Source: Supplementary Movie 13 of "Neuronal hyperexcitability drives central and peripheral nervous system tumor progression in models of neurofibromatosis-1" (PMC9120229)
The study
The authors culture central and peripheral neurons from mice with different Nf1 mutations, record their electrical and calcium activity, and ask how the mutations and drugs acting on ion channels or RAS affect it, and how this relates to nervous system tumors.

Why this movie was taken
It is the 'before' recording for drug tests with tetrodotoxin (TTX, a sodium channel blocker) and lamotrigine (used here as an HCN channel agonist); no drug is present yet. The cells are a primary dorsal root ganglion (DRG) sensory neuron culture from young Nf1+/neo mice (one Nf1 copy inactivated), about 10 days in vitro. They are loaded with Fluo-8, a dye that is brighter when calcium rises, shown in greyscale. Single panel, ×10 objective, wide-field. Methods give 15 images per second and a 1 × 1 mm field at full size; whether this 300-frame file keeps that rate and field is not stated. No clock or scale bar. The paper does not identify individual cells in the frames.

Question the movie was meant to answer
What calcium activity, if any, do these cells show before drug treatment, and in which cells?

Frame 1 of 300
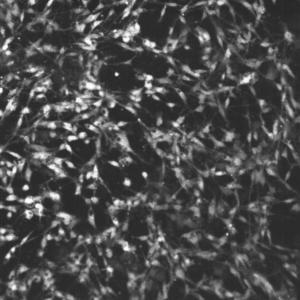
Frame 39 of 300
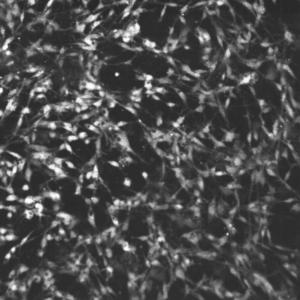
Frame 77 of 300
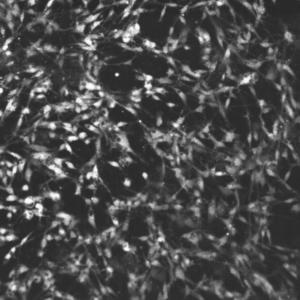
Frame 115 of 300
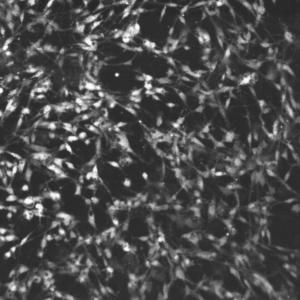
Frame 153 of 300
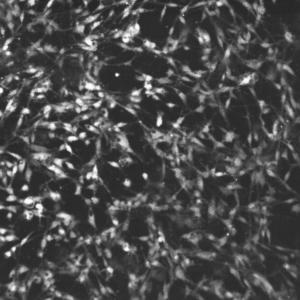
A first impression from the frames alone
Two pulsing cells are often, but not always, in step. By the per-frame notes, nine of one cell's twelve transients fall within two frames of the other's, against three or four expected by chance, yet some pulses of one fall between pulses of the other. The mean intervals differ (about 1.3 and 1.8 s at 15 images per second). Inference: the slower cell may follow the faster one with dropped beats, or both may receive an unreliable common input. Mature sensory neuron bodies are generally thought to have few direct synapses on one another, so coordination would be notable here. The contact sheets are too sparse to show the pulses. One pair, picked because it was active, is weak statistics.

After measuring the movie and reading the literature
Two touching pulsing cells, partly in step
In one pair of neighbouring cells in a sensory-ganglion culture, 9 of one cell's 12 calcium pulses coincide with the other's (2 to 3 expected by chance), but each also pulses alone, neither leads, and with one hand-picked pair chance remains nearly as likely as real coordination.

What could not be tested comes first: no cell marker, no gap-junction or ATP block, and no second pair. The drug movies show other fields. The finding rests on one hand-picked pair.

The count itself holds. Two faint cells, C beside the bright spindle and D up and to its left, pulse repeatedly, and 9 of C's 12 pulses fall within two frames of one of D's, against 2.3-3.0 in surrogates. The excess survives jitter of D (p 0.023 to 0.002). It weakens to 3 of 12 when only D's largest peaks are kept and is not significant in the first 100 frames. Blur, flicker and drift do not explain it: unpaired pulses light one cell only, and background between the cells is quiet.

Is it more than a lucky pair? Shifting every cell independently and taking the best near pair gives p of 0.02-0.03 within this movie. Over six movies it gives 0.019, 0.08 or 0.25 as the activity cutoff is lowered. C never exceeds r = 0.34 with 270 uncoupled spots from other movies, against 0.43 with D, yet it reaches 0.40 with a cell 143 pixels away, and near pairs in general show no excess. I leave real coordination at about even odds.

The follower reading fails. C beats without D at 55 and 248, onset differences take both signs, and C's tail peaks before D's tail in 10 of 10 matched events. A shared input or weak mutual coupling remains possible but untested.

The stills hid one thing. The rise moves along each cell: in D, lobe before body in 17 of 18 events and tail after body in 14 of 16; in C, tail before body in 9 of 14, with 4 together and 1 reversed. The paper's 3-minute traces and rates suggest 300 frames span about 3 minutes, making the waves about 30-55 um/s, ordinary for calcium release from stores, and the intervals about 12-16 s. This timing is inferred. With culture in serum it leans towards non-neuronal cells, without proving it.

The paper reports single-cell rates and traces, not pairs. The nearest work opened, on zebrafish DRG satellite glia, already shows simultaneous and isolated transients with gap-junction-dependent correlation. What is left is one unidentified pair, worth a low score. Markers, carbenoxolone, apyrase and many touching pairs chosen in advance would settle it.

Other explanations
1. Chance alignment of two oscillators of similar period, picked because it looked synchronous: about 45%. For: family-wise p up to 0.25, the 143-px partner at 0.40, no synchrony in the first 100 frames, unlocked wave origins, dependence on D's small peaks. Against: 7 of 12 within 1 frame vs 1.2-1.8, jitter p 0.002-0.023, family-wise p 0.02-0.03 within this movie.
2. Slower cell follows the faster with dropped beats: about 3%. Against: C beats at 55 and 248 without D; onset differences of both signs; C tail before D tail in 10 of 10.
3. Shared blur, flicker or drift: below 3%.
4. One cell with two compartments: below 5%; tails meet, but many beats stay on one side and the D-tail and C-tail peaks are ordered against D-to-C passage.
5. Neurons coupled by synapses or gap junctions (a form of the coordination case): about 15% within it; known in culture, untested here.

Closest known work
Nearest: PMC10564127 (opened at passages). Zebrafish DRG satellite glia show simultaneous and isolated spontaneous transients; carbenoxolone lowers the share of high correlations. Same: neighbours sometimes together, sometimes alone. Differs: in vivo, fish, identified glia, populations, pharmacology.
PMC7928449 (opened at passages): correlated calcium events between cultured adult mouse DRG neurons, blocked by glutamate antagonists; cites synchrony in DRG cultures ascribed to gap junctions. Differs: identified, stimulated neurons.
PMC13762488 (opened at passages): coordinated firing of cultured DRG neurons on electrode arrays at +/-20 ms. Different time scale.
PMC3187810 (opened at passages): spontaneous calcium transients in near-confluent bladder myofibroblasts, more frequent with ATP, unsynchronised at low ATP.
PMC9916822 (abstract only): DRG neurons dye-coupled to satellite glia of neighbouring neurons.
Left as new: only a single unidentified pair in an Nf1+/neo culture with loose phase preference and its own wave in each cell.

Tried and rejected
Optical crosstalk, flicker, drift (rejected). Strict following and a fixed leader (rejected). Passage of the wave from D's tail to C's tail (against: C tail first in 10 of 10). Locking of wave starting points (not significant). General near-neighbour excess in six movies (not found: 1 of 35 above the cross-movie 99th percentile). An idea that some C-tail rises are failed beats triggered by D was dropped: only 2 of 16 C-tail peaks (14, 160) lack a C-body peak within 6 frames, and neither has a D-tail peak. Family-wise p over all movies at 5 or more events (0.018) is not usable, because its best pair (0.96) is probably one cell. First all-movie scan returned nothing, rerun as a check. Pairwise circular shifts alone were too lenient, since distant pairs also reached p near 0.

